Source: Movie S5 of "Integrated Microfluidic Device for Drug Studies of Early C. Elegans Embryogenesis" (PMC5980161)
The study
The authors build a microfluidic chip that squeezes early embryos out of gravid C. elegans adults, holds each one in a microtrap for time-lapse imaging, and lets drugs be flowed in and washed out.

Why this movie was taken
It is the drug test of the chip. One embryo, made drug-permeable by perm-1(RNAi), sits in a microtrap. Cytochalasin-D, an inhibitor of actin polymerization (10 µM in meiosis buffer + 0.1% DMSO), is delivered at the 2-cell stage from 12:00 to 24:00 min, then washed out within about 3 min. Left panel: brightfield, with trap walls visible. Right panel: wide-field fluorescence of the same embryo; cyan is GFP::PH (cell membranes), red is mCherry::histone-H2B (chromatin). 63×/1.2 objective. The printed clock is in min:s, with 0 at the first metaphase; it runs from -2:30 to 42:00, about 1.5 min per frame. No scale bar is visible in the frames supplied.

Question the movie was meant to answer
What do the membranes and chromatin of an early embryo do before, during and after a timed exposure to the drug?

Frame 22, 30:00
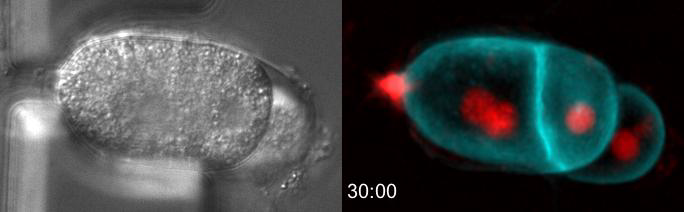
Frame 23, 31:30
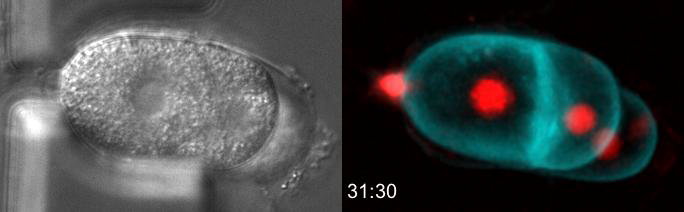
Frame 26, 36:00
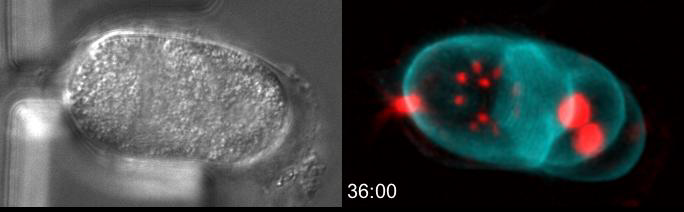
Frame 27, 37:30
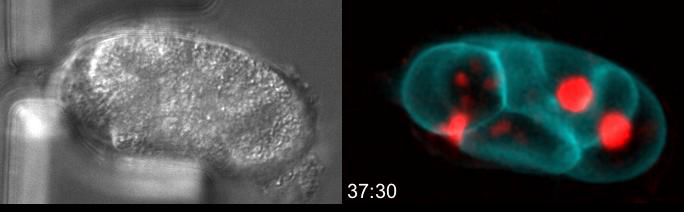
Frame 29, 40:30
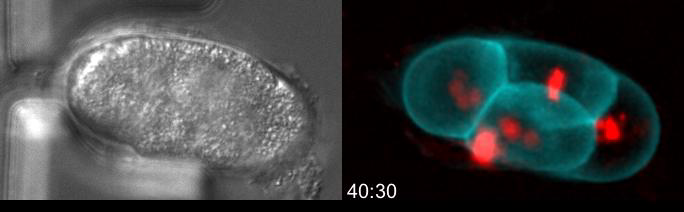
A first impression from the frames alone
AB's scattered chromosomes fall into roughly four clusters around an empty centre, as a tetrapolar spindle would produce. Frames: the chromatin is a cross-like, armed clump at 33:00 and a multi-lobed lattice at 34:30. At 36:00 it is about ten small masses, grouped roughly as an upper set, a lower set, one or two near the anterior side, and two faint ones on the side toward EMS, around a chromatin-free middle. Knowledge: a cell that skips one cytokinesis should carry two nuclei's centrosomes, hence about four poles, and C. elegans chromosomes are holocentric, so one chromatid can attach to several poles. Inference: the grouping could be a tetrapolar anaphase in which chromosomes move as small clusters and not as four clean sets. Poles are unlabelled and depth is projected.

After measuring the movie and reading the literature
Chromosomes scatter when a two-nucleus cell divides
In the one embryo filmed, a cell that a drug had left with two nuclei scattered its chromosomes into about ten clumps at its next division instead of two sets; extra spindle poles are the likely but untested reason.

The pole count, on which the first reader's idea rests, cannot be tested here: no spindle label, one treated embryo, one frame of full scatter. What follows concerns one cell.

The scatter is real. AB's first mitosis, in cytochalasin, gave a thin plate and two chromatin masses. Cytokinesis failed and AB kept two nuclei, as the paper reports. After washout the nuclei overlapped, then came an angular clump at 33:00 and a lobed block at 34:30. At 36:00 the detector that found two masses in the first anaphase found ten. They do not split into two packets along any axis, unlike simulated bipolar anaphases. Fluorescence is a projection of 15 slices, so this is not one slice of a normal anaphase. Lumpy chromatin persists to the end in two AB-derived cells.

Several measurements go against the four-cluster reading. Three groups fit better than four, and random points score as well at four in 54-87% of runs; the empty centre is within chance. Brightfield texture shows two main smooth zones, as about AB's first spindle, though one focal plane can miss others. Chromatin shape before anaphase is wider than AB's first plate but no rounder than EMS at 42:00. A five-plate, four-pole model fits the layout, yet a featureless ellipse fits the earlier frames better.

A multipolar spindle is still the best explanation, mainly from known biology. Two sister nuclei should bring four centrosomes after duplication. In C. elegans zygotes depleted of ATX-2, failed cytokinesis is followed by a tetrapolar spindle with labelled poles. The DMSO embryo segregates chromatin in two. P1, also blocked but then rescued, gives an EMS with a single compact chromatin mass, though its anaphase is not filmed. The main rival is a bipolar spindle with severe mis-segregation: two daughter cells and two smooth zones fit it, masses at the sides as well as the ends fit it poorly. Stress or light damage is less likely.

The paper describes the binucleate stage and AB's later cleavage into two cells, but not the scatter, and Fig. 4 jumps from 27:00 to 40:30. This is therefore an unreported but expected event, a new case of a known kind. For this embryo it qualifies the paper's 'rescue': AB's cytokinesis recovered, but its chromosome segregation was abnormal. Labelled centrosomes with fast stacks from 31:30 to 37:30, in several treated embryos, would settle the pole count.

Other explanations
1. Bipolar spindle with gross mis-segregation, about 13%. For: two DIC smooth sectors, as in AB's first mitosis; two daughter cells; a pre-anaphase outline no rounder than EMS at 42:00. Against: masses to the left and right as well as at both ends, and no two-packet split on any axis. That test assumes two tidy packets, so extreme lagging is not excluded.

2. Chromosome damage from light, perm-1 fragility or mechanical stress, about 4%. For: some cells next to the trap edge fail to develop. Against: AB's first anaphase was clean; EMS chromatin in the same embryo condenses to one mass; DMSO embryo normal.

3. Residual cytochalasin as sole cause, about 2%. Against: cytokinesis had recovered in P1 at 27:00, and AB's first anaphase was clean in the drug.

4. Imaging artefact, under 1%. Against: lumps persist in four later frames; dim masses are discrete red peaks (93 and 69 grey levels).

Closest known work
Nearest: PMC5045193 (opened at passages), C. elegans atx-2(RNAi). Same: cytokinesis fails after centrosome duplication, then a tetrapolar spindle forms at the next mitosis, with gamma-tubulin labelled. Left as new here: a transient drug block, in AB instead of the one-cell embryo, with cytokinesis restored, and the scattered anaphase itself; poles are unlabelled.

PMC12141670 (opened at passages): ssna-1 deletion; multipolar spindles in early blastomeres (89.6% tripolar, rest tetrapolar), from centriole fragmentation, not failed cytokinesis.

PMC3173474 (opened at passages): perm-1(RNAi) with latrunculin A blocks cytokinesis but not nuclear division; passages read do not follow the next mitosis.

PMC5278433 (opened at passages): CK2 depletion, cytokinesis failure and missegregation; no tetrapolar anaphase in passages read.

PMC11536048, PMC12426773 (opened at passages): cytokinesis failure; no multipolar second mitosis in passages read.

PMC4891019 (search result only): cytokinesis failure then multipolar mitosis after asbestos treatment of human cells.

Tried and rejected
- Four-cluster test: no support; underpowered.
- Empty centre: not beyond chance.
- Two-packet test: gap 0.40, unlike simulated bipolar anaphases, but the simulations assume tidy packets.
- Five-plate rhombus (post hoc): intensity pairing best 7% of 945 matchings; template top 1.4% and 0.3%. Rejected, as a featureless ellipse does better in both frames.
- Thin-plate argument: narrowed, since EMS at 42:00 has minor/major 0.77, as round as AB at 33:00 (0.76).
- DIC texture: in AB's first mitosis two smooth sectors (positive control); at 34:30 and 36:00 again two main ones. Counts against four, but one focal plane.
- Ploidy from summed chromatin: not attempted, as chromatin saturates near 254.
- Pole count, and repeat in another treated embryo: cannot be run.

